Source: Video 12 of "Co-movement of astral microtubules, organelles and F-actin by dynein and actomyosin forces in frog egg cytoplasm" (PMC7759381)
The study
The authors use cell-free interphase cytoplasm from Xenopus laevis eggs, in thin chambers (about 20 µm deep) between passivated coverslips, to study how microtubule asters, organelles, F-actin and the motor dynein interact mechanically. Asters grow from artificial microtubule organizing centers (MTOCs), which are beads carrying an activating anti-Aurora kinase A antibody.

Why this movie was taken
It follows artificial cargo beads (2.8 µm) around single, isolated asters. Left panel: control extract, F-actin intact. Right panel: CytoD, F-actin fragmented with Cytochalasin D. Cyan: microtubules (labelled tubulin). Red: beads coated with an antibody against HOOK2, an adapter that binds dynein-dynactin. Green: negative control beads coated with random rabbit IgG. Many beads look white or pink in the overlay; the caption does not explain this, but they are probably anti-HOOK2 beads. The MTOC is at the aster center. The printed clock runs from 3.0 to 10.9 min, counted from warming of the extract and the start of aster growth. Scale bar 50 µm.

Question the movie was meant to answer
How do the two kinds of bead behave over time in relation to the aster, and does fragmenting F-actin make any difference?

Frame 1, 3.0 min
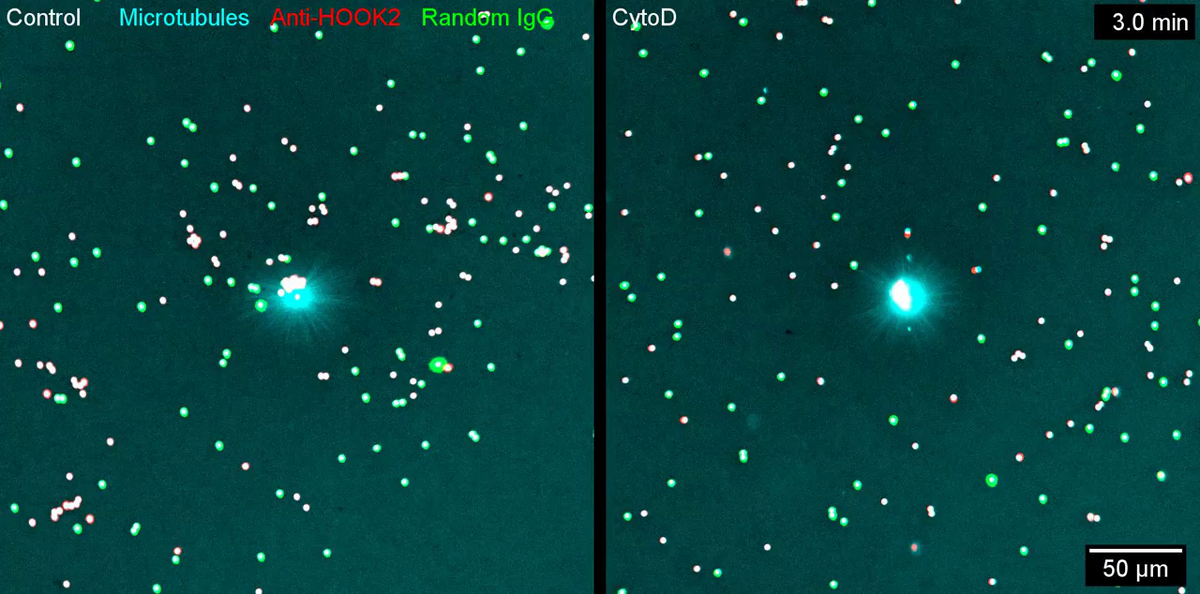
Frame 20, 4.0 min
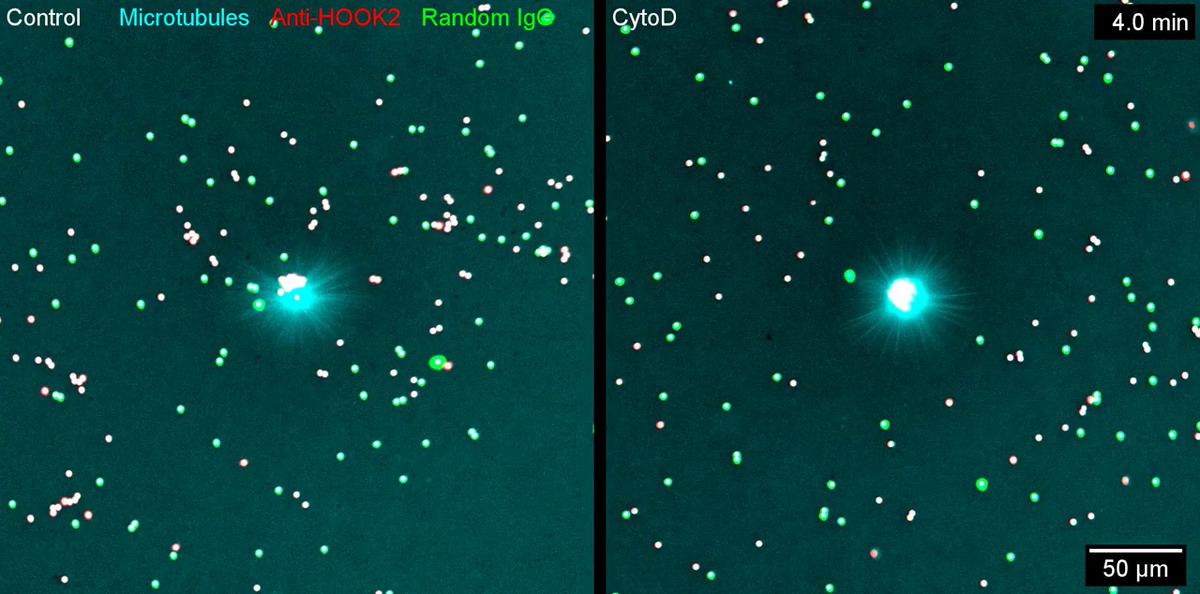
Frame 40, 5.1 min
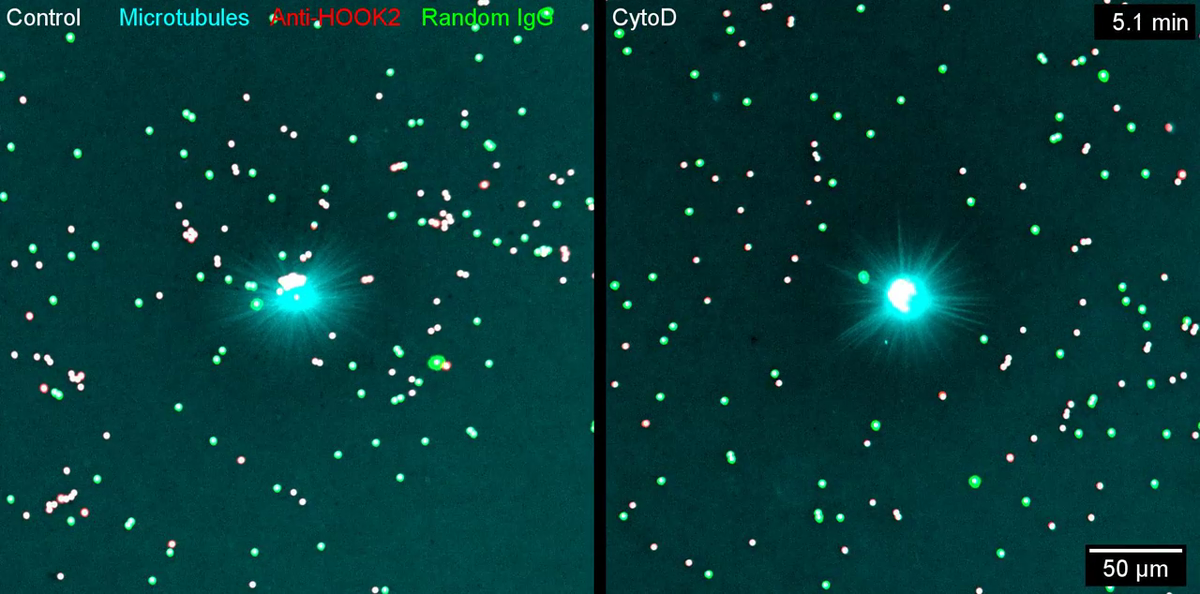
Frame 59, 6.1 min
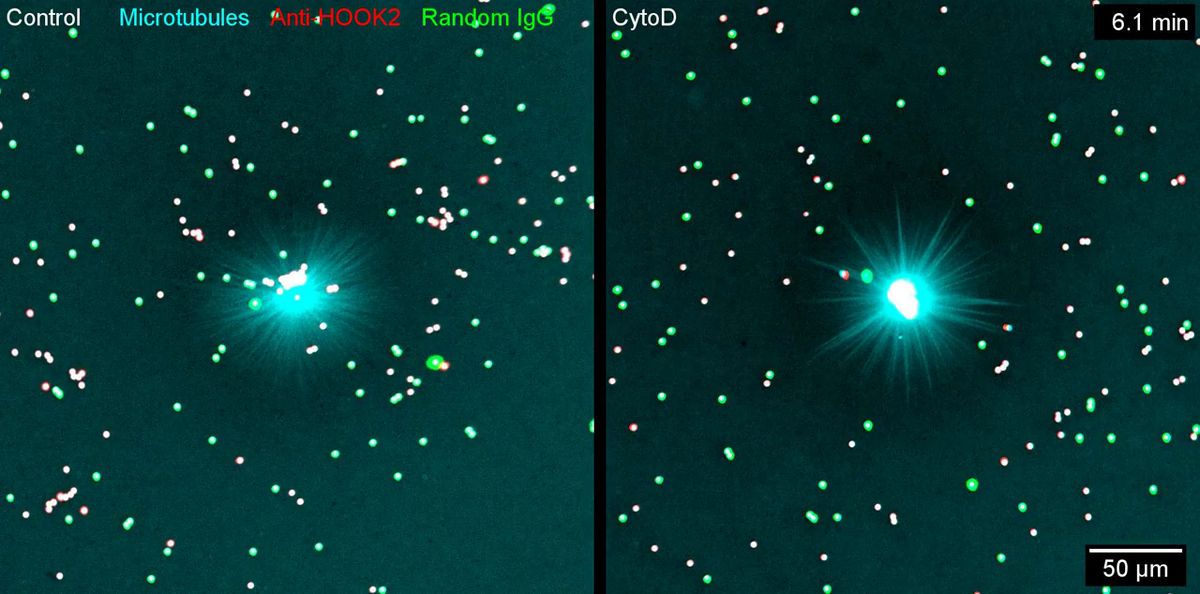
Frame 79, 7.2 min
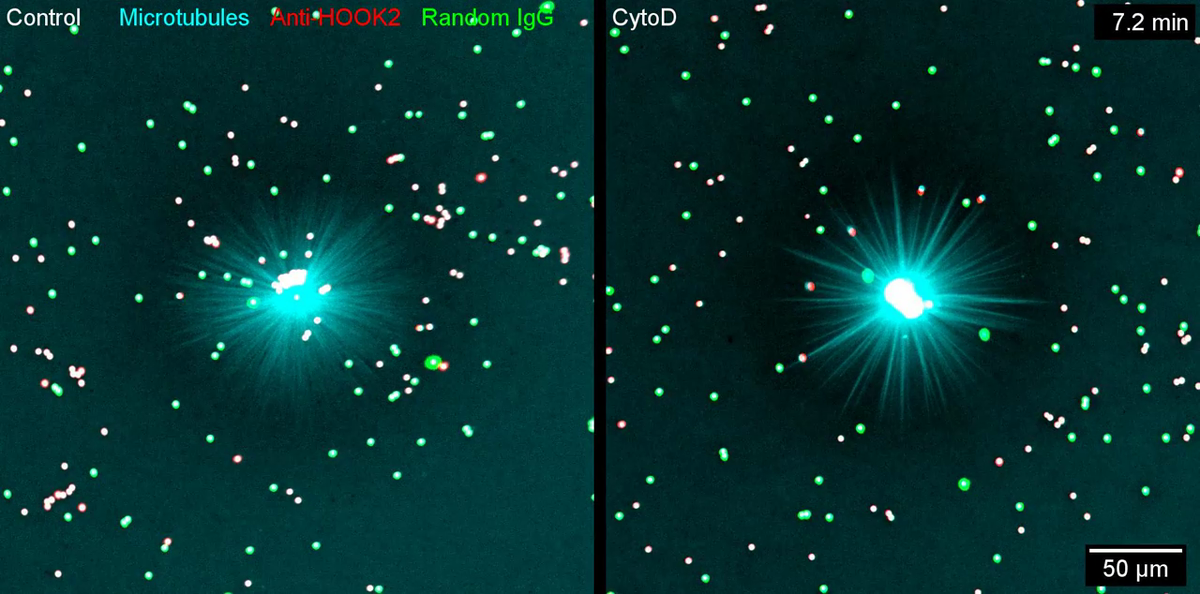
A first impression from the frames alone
Control cargo brakes inside the aster and stalls short of the MTOC; without F-actin it goes on to the center. Seen: anti-HOOK2 beads in control start when the edge arrives, run at about 0.3-0.5 µm/s, slow farther in, and about 29 remain strewn 15-60 µm from the MTOC at 10.9 min, against about 5 in CytoD, where most merge with one central cluster. Random-IgG beads beside both groups mostly stay. Inference: F-actin acts as a position-dependent brake on dynein cargo rather than a barrier to capture. Crowding by earlier beads, altered tracks, or motor loss could also contribute.

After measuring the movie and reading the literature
Beads slow more inside asters with intact actin
In one frog-egg-extract aster with intact actin, beads hauled inward by dynein lost about a third to a half of their own speed on the way in, against about a tenth in one aster with fragmented actin; most beads that seemed stuck short of the center were still travelling when the movie ended.

The decisive causal tests could not be run: F-actin was not imaged or locally removed beside the beads, bead density was not matched, and there is one aster per condition. What follows establishes a slowing, not its cause.

Dynein pulls anti-HOOK2 beads toward the center of a growing microtubule aster. The first reader saw control beads slow inside and strand, while beads without F-actin ran through. The slowing is real; the stranding mostly is not.

I tracked both bead classes over 100 unique images. Mean speeds match the paper: 0.22 µm/s in control, 0.76 in CytoD. Followed individually, 14 of 14 control beads slowed between outer and inner segments, to a median 0.65 of outer speed; in CytoD 11 of 14 did, to 0.91. Speed rose with radius in 23 of 25 control beads and 17 of 20 CytoD beads, but about eight times more steeply, relative to mean speed, in control. Simulated constant-speed beads show no slope, and outer control beads stay fast in the same final minute.

Beads strewn at 15-60 µm are mostly in transit: 23 of 23 at 25-60 µm were moving in the last minute; only those against the central pile had stopped. The paper's Fig. 8 runs longer and shows most beads near the center.

Several measurements oppose an F-actin brake set by position. Clock-matched, CytoD beads also slow by 20-25%, and the absolute loss, about 0.2 µm/s, is similar in both extracts. Control beads that started near the center (12) did not slow until inside 25 µm, and pooled speed at 25-35 µm equals that at 130-160 µm. Time aboard predicts control speed better than radius, though the two are collinear. Well-separated beads also slow, but there are only five paired. In Video 9 F-actin does not rise steadily inward, whereas ER does. The best reading is that resistance rises in the older, inner aster and intact F-actin contributes, perhaps with organelles and microtubules: about 45%.

The paper calls bead speed constant throughout asters and uses this to set beads apart from organelles. Its Fig. 8C plots bending trajectories, but 8D pools speed over radius. The finding qualifies that statement for this actin-intact aster; in CytoD 'nearly constant' is fair. A later preprint finds passive beads least mobile inside actin-containing asters, which fits.

Deciding test: speed against radius and time aboard in the deposited trajectories, then more asters at low, matched bead density with an F-actin probe.

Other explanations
1. Organelle/ER packing or dense, older microtubule structure slows beads, with F-actin setting the overall speed only: 25%. For: ER rises inward; microtubule signal correlates with slower speed in both extracts (-0.50, -0.56); absolute losses are similar; dextran exclusion within about 50 µm is reported. Against: proportional loss is larger in control, although organelles accumulate more centrally without F-actin (paper).

2. Crowding by earlier beads: 15%. For: more, clustered beads in control; isolation weakens the effect (about 30% rather than 44% loss, 0.291 to 0.203, n=6 and 6); neighbour distance rho 0.21. Against: isolated paired beads slowed in 5 of 5 in control (ratio 0.67, p=0.06) and 6 of 9 in CytoD (0.90, p=0.13). Too few to exclude.

3. Time aboard (motor loss, passenger load) or different tracks and height: 15%. For: time aboard is the best single predictor in control (R² 0.298), and speed at 22-45 µm falls with it; CytoD beads look defocused. Against: at 70-140 µm speed does not fall over the first 1.8 min aboard.

4. True stalling beyond 16-25 µm: rejected for beads in this movie (23 of 23 and 6 of 7 moving).

5. Tracking, drift or selection artefact: rejected for control.

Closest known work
Nearest: PMC7759381 (source; opened). Same beads, three-fold slowing by F-actin, and organelles that slow inside asters. It calls bead speed constant. What is left as new: within-bead slowing in the control aster of this movie, proportionally larger than in CytoD.

PMC13640693 (bioRxiv 2026; passages opened): passive 0.5 µm beads are least diffusive inside asters (D 0.030 µm²/s), intermediate in microtubule-free F-actin cytoplasm, most mobile at the midplane. Same idea of stiffer interiors; no motor-driven radial profile in the passages read.

PMC3698173 (passages opened): model of dynein cargo drag centering asters; no position-dependent brake in the passages read.

PMC7031414 and PMC5552355: search hits only, not opened. Seven searches of titles and abstracts found no other report; full texts beyond those named were not searched.

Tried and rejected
Stalled beads: rejected, 23 of 23 at 25-60 µm still move. Global run-down: rejected, clock-matched outer beads are fast. Pure radius as the brake: weakened by the early cohort and the pooled profile. Pure time aboard: not excluded, although absent at 70-140 µm. Bead area as a focus check: no useful relation (rho about -0.1). Monotonic F-actin gradient: not supported by Video 9. Departure-threshold bias: rejected by simulation. Crowding: not excluded, few isolated beads.

